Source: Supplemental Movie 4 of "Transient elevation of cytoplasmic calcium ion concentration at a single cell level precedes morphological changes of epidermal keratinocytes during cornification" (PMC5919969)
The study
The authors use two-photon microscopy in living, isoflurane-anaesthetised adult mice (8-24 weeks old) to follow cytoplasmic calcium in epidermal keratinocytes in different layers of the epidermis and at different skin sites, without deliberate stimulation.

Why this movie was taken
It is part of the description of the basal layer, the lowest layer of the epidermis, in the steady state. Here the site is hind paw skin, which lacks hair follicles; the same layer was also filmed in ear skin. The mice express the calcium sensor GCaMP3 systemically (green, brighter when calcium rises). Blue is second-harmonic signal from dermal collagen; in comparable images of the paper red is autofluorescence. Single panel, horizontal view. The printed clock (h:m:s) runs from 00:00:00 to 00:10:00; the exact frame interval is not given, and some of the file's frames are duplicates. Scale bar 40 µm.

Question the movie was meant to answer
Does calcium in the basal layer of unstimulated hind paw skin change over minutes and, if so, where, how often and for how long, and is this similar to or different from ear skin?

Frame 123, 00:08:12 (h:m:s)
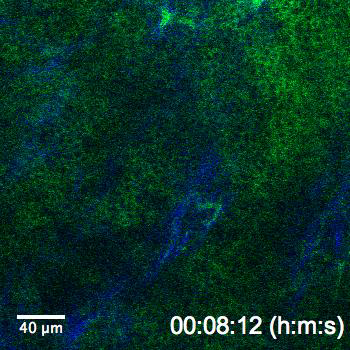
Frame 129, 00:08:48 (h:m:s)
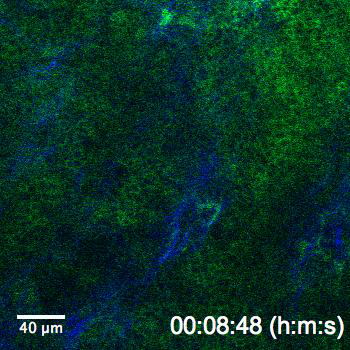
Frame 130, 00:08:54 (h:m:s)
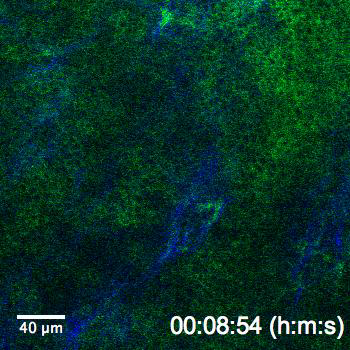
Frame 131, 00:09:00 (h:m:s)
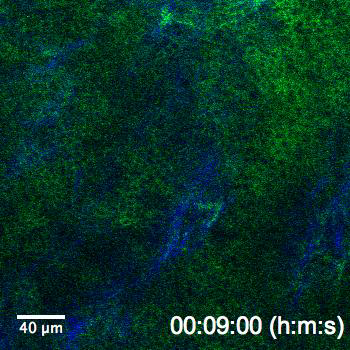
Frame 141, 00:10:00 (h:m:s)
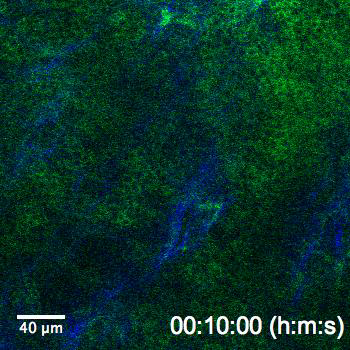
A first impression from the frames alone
Process-bearing structure at the epidermal-dermal border shows its own calcium transient, slower than the keratinocyte spike. Seen: GCaMP3 along a forked, thin outline rises about 18% at 00:08:42, 60% at 00:08:48 and 43% at 00:08:54, and is nearly at rest (12%) at 00:09:00, while the collagen signal beside it does not change. Parts of the same strand area also look brighter at 00:05:30, and perhaps at 00:06:12 and 00:07:00, so it may be repeatedly active. The authors do not mark it. Established: a systemic sensor also reports non-keratinocytes, and skin has nerve fibres, dendritic cells, fibroblasts and vascular cells near this border. Inference: a nerve ending, a dendritic cell or another dermal process-bearing cell is spontaneously active next to the basal layer. It is larger in relative amplitude than most marked keratinocyte events, and it raises the question of whether such activity precedes or follows basal-cell pulses.

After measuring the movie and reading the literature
Calcium flash beside collagen, cell type unknown
One spot about 10 micrometres wide at the epidermis-dermis border of mouse paw skin flashes once for about 12 seconds in the calcium channel, and the bright branched strand beside it rises faintly with it, but the cell type cannot be told.

This rests on one event in one movie, and the test that would identify the cell, a restricted sensor or a z-stack, cannot be run here.

What is seen is sound. In the hind-paw basal-layer movie a spot about 8 by 10 µm, 45 µm from the cell marked at 00:01:54, brightens at 00:08:48 and 00:08:54, 50-70% above rest depending on the region measured. It is the strongest unmarked event of a blind detector. The image does not shift and the neighbouring collagen stays level.

Parts of the first reading fail. The large rise is a compact spot beside the fork, not the fork's outline. It is not slower than keratinocyte spikes: two marked events last as long or longer. The brightening at 00:05:30 is about 29 µm away, so this spot was seen to fire once.

One part gains some support. The bright strand around the spot rises by about 7% at the same moment while dim tissue at the same distance does not. The same measurement gave nothing at five other small events here, and reached three standard deviations in only 6 of 369 isolated ear events. Thus the spot may belong to the strand. Against this, the rise fades beyond about 14 pixels, collagen in some of the same pixels also rises slightly, and focus wavers in nearby frames.

Which cell is inference. The sensor is systemic. A strand-associated cell is slightly favoured, and a capillary cell is the leading candidate, because palmoplantar capillary endothelium fires spontaneously for about eight seconds on average. A dendritic cell or fibroblast is possible; a nerve ending is less likely for so wide a spot. An ordinary keratinocyte remains close behind: size, height and duration all fit, and half-durations of 12 s or more occur in 78 of 342 and 36 of 188 events of ear movies 1 and 2.

The source paper reports sporadic basal spikes and their lower frequency in paw, but not this event or any process-bearing cell. Whether it precedes or follows keratinocyte pulses is untested and cannot be learned from one event. The modest lesson is that, with a systemic sensor, flashes at the collagen border need not all be keratinocytes.

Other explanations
Ordinary basal keratinocyte in a tilted plane, with scattered light or a thin cytoplasmic extension: about 40%. For: size, peak and duration fit marked events here and ear events (median areas 67-74 µm2). Half-duration of 12 s or more occurs in 78 of 342 events in ear movie 1 and 36 of 188 in movie 2, both at 2 s per frame. Against: the neighbouring-strand rise is rare in keratinocyte-dominated movies (6 of 369).
Dendritic cell, fibroblast or other non-endothelial stromal cell, or nerve ending: about 25% of the total, within the 55% above. For: angular body with short stubs. Against: no long process fires strongly; a nerve ending should be thinner than 10 µm (inference).
Artefact (noise, drift, focus): about 5% for the spot; more for the faint arm rise, since focus wavers. Against: two consecutive frames, z 12-13, stable position.

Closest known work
Nearest: PMC12393453 (passages opened; published version PMC13320711 seen in search only): spontaneous events in palmoplantar capillary endothelium of anaesthetised mice, mean 8.36 s, identified by a restricted sensor. Same: site, state, similar duration. Differs: here one event, no identity. PMC10140546 (passages opened): keratinocyte-restricted GCaMP6s, 65.9% of events single-cell. PMC5919969 (source, opened): same class, event not marked. Searches for Langerhans, fibroblast, macrophage or nerve-ending calcium in resting skin gave no direct match by title and opening. Left as new: only the possibility of a non-endothelial strand cell.

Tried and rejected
Rejected: noise, drift, slower kinetics, repeated firing of one spot, strong spread along the fork. Revised: my first report called the keratinocyte the best reading; the control added since went against it. A check failed and was repeated as a check, in which arrows hid most marked events, so it is not used for hind-paw frequency. Ear movie 5 contains spreading waves, so 4 of its 6 control hits may be neighbours firing.

